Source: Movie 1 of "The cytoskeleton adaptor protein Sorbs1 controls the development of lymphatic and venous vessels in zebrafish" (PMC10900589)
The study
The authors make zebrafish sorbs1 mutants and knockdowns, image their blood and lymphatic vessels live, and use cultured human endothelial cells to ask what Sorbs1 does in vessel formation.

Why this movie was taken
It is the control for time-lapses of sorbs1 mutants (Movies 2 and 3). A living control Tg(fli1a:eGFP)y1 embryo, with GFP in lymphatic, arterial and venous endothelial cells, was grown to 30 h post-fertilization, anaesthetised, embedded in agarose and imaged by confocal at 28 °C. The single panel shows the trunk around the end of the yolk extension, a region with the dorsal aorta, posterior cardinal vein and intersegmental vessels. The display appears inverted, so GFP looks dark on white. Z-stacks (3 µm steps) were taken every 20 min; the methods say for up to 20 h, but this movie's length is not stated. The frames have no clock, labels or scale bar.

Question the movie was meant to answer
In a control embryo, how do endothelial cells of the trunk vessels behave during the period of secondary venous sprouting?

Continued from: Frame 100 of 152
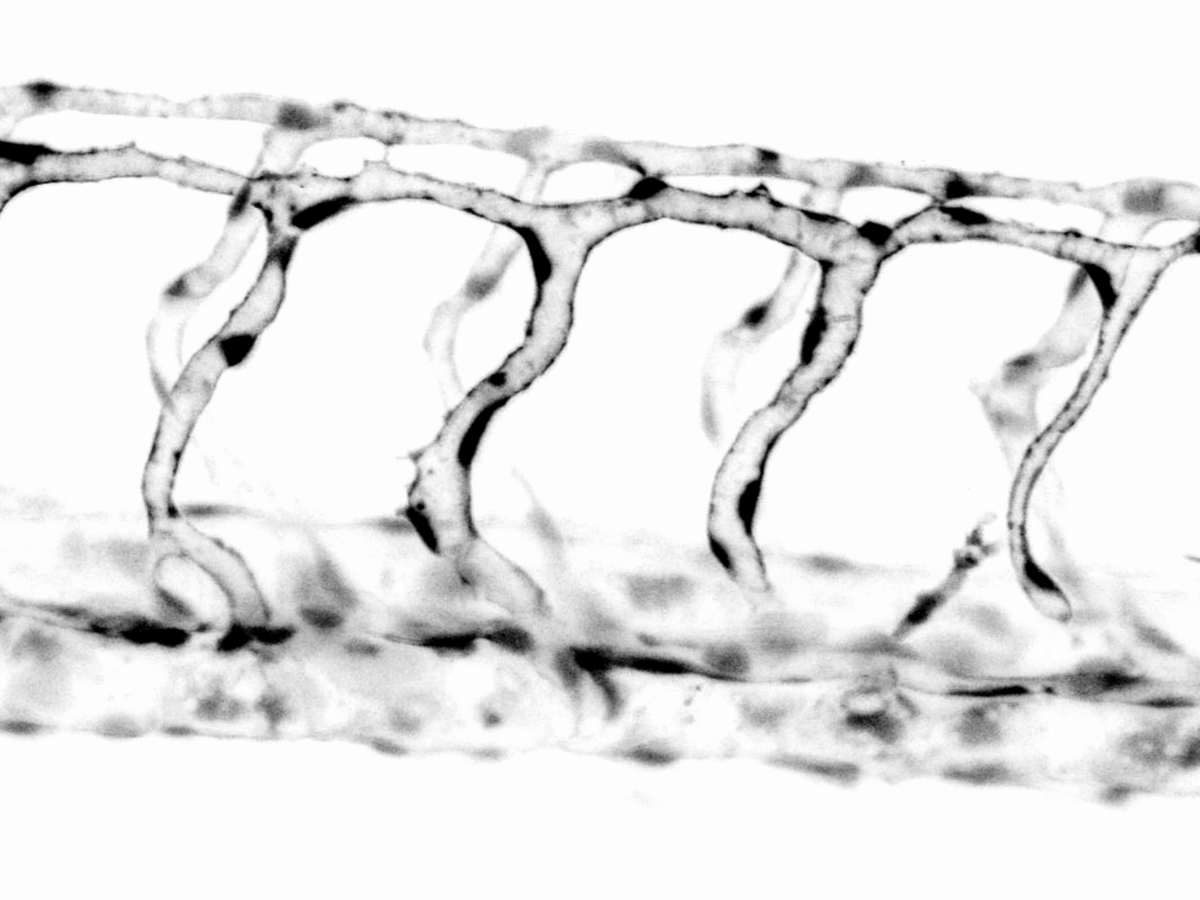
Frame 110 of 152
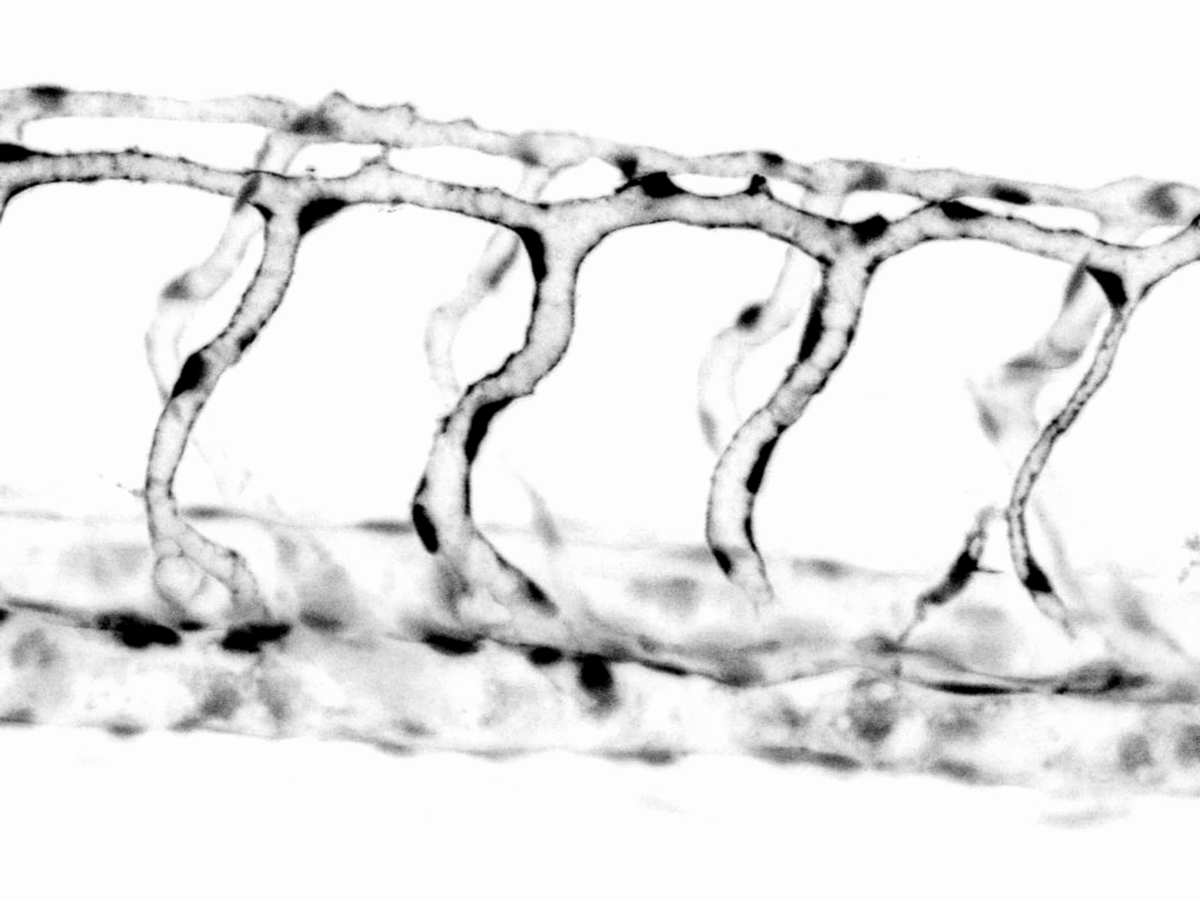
The venous sprout near the last intersegmental vessel is advancing as a migrating cell: its dense body has climbed farther from the vein, leaving a thin tail to the aorta–vein boundary, while its branched tip has condensed beside the vessel's stalk. A narrow gap remains, so its choice between joining that vessel and becoming a lymphatic precursor is still open.

In the cord-like vessel, the basal spikes withdrew early and the wall smoothed. A dense cell body then appeared within its venous link, above a rounded cell in the vein, so venous endothelium is probably moving into the connection, though local rearrangement could look the same.

The first vessel's mid-stalk cell spread across the tube, then shifted ventrally onto one wall as the dorsal constriction cleared, reopening the path. Its venous link has become irregular beside the persisting arterial loop, so the connection lasts but its shape does not. The bulge from the near-side dorsal vessel still meets its far-side partner through a thin strand, supporting a cross-link there.

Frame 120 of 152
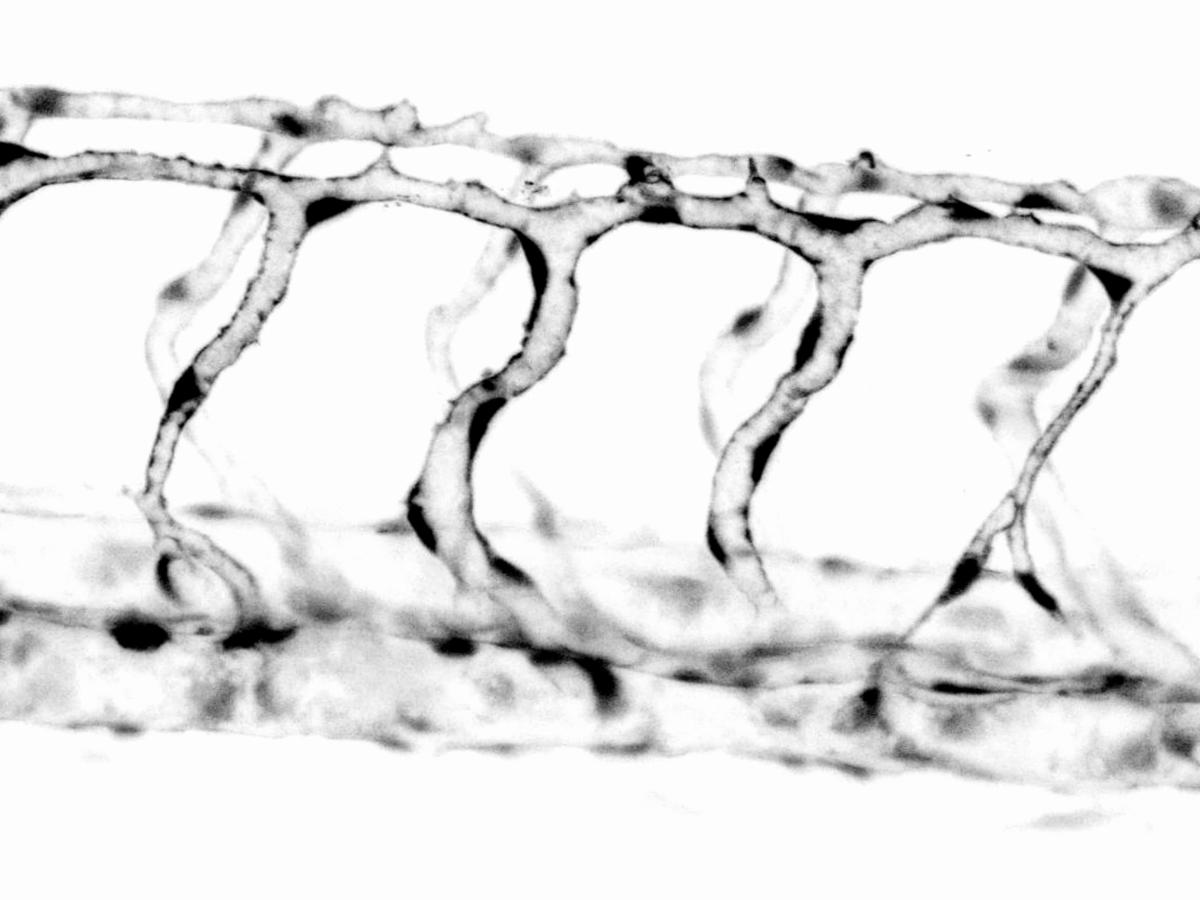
The third venous sprout has joined the last intersegmental vessel: its branched tip has closed the gap and widened into a pale-cored, two-walled arm continuous with the stalk. This does not yet decide the vessel's fate. In other work, at least 77.5% of future arteries also carried a transient venous link, and sprouts that detach again form lymphatic precursors (PMC6737902). The sprout's dense cell body has stayed about where it was while the strand behind it straightened, and a dense cell in the vein now lies beneath it, perhaps preparing to follow. The arterial root remains, so the vessel probably has dual links; flow is unproven.

The first vessel's lower stalk has narrowed by more than a quarter, with its venous link also slimmer, while dense endothelium gathered on the arterial loop. Lower pressure or wall rearrangement could cause this. In the cord-like vessel, the link's dense cell has climbed dorsally and the vein cell below has stretched toward it, supporting venous cell entry. On the aortic floor near the first vessel, a dense cell has rounded up, perhaps to divide or to leave the wall.

Dorsally, a cell rounded and then flattened into the near-side vessel, possibly dividing, though another cell was already beside it. The bridge between the paired dorsal vessels persists, consistent with a cross-link.

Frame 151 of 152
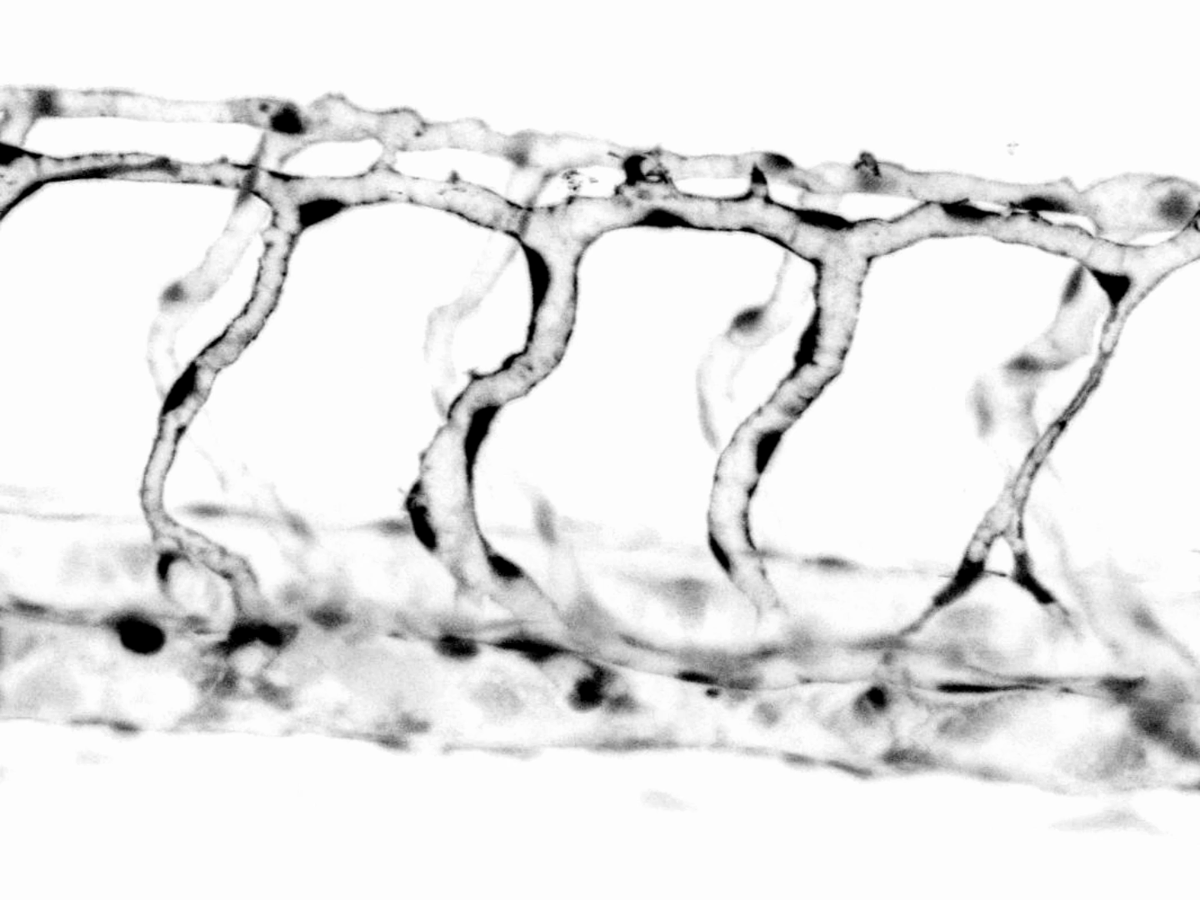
The last intersegmental vessel is merging its venous and arterial roots. Their fork has shifted ventrally, the stalk just above it has widened, and pale spaces now reach the dense cells in both arms, while the upper stalk has thinned. Lumen expansion and wall rearrangement probably shorten the separate roots, but each still narrows below its cell, so neither has a proven open path. The first vessel's lower stalk has smoothed but only slightly rewidened, and its venous link is crooked and unevenly walled beside the persisting arterial loop. Its narrowing has therefore not clearly reversed, and which root will be kept cannot be told.

Below the cord-like vessel, the stretched vein cell has become compact within the vein, weakening my case that it was following the sprout. The rounded cell on the aortic floor is still compact, without visible daughters. The dorsal bridge has widened, supporting a cross-link.

This is one brief remodelling step, probably 20 min; the rest of the interval is a held image, so it does not show stability. The movie ends with three near-side vessels linked to the vein and the third without a visible link. Arterial connections remain, so complete conversion and flow are unproven.

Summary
Blood endothelium builds the trunk circulation in two steps: aortic sprouts form intersegmental and dorsal vessels, then venous sprouts join some of them. The aortic network is already in place at frame 1, with uneven lumens. The movie holds only 21 different views, each shown for about five frames, with long holds on the first and last. At one 20-min stack each it spans about 6 h 40 min, assuming no stacks were skipped.

From frame 30, the arterial cords hollow as their cells flatten and shift, while filopodia probe from the vein. A venous strand reaches the second vessel by frame 40 (about 1 h), thins to a faint wall at 50, hollows at 55 and is a two-walled tube by 60–65 (about 2.5 h). A second sprout touches the first vessel at 80, is two-walled by 90 and wide by 100 (about 5 h). A third probes from the start, advances as a cell at 100–110 and joins the last vessel by 120. Three of four near-side vessels end linked to the vein, and the third has no visible link. In the linked vessels, arterial roots or stubs remain. The dorsal vessels widen and probably cross-link. Flow was not imaged.

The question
The movie answers this partly. Control venous endothelium sends out filopodia that branch, shorten and lengthen (frames 30–80). Some become strands that contact intersegmental vessels (40, 80, 120), and links at the first two vessels become wide, two-walled tubes (65, 100). Meanwhile, arterial vessels open and their cells rearrange (30–90). Connection is asynchronous: contacts are spread over more than 5 h, each taking one to three hours or less to become two-walled.

The movie does not show completed conversion to veins: arterial connections persist at its end, and neither flow nor venous identity is reported. In other work most future arteries also gain a transient venous link (PMC6737902), so linked vessels cannot be counted as veins. No near-side sprout clearly becomes a lymphatic precursor; faint, deeper strands cannot be assigned. One anaesthetised embryo and four vessels cannot define normal variation, and slowed flow itself shifts the artery–vein balance, toward veins in one study (PMC6294260) and arteries in another (PMC6737902).

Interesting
Cell movement may foretell which vessels link. In the last vessel, a cell climbs over half the stalk (55–100) before the sprout joins at 120; in the first, one climbs about two-thirds by 75, before contact at 80. In the third, which stays unlinked, a cell slides ventrally by about a third (40–60), then partly returns (100–126). In other work, cells of future veins move dorsally before contact, while those of future arteries stay or drift ventrally (PMC6737902). Confidence is low: four vessels, and the first vessel's cell reverses repeatedly. Track nuclei in many segments until fates resolve.

The two vessels with the least open lumens were joined first. Arterial flow is reported to protect vessels from venous capture (PMC6294260), but perfusion before contact seemed unlikely to set fate elsewhere (PMC6737902). Image flow and a Notch reporter before sprouting.

Endothelial cells move up and down within opened tubes, narrowing and reopening them (65–110), sometimes above a swollen lumen, so calibre may depend on cell position as well as pressure. Shape changes are clear, their cause is not. Use faster stacks with junction labels and stopped flow.

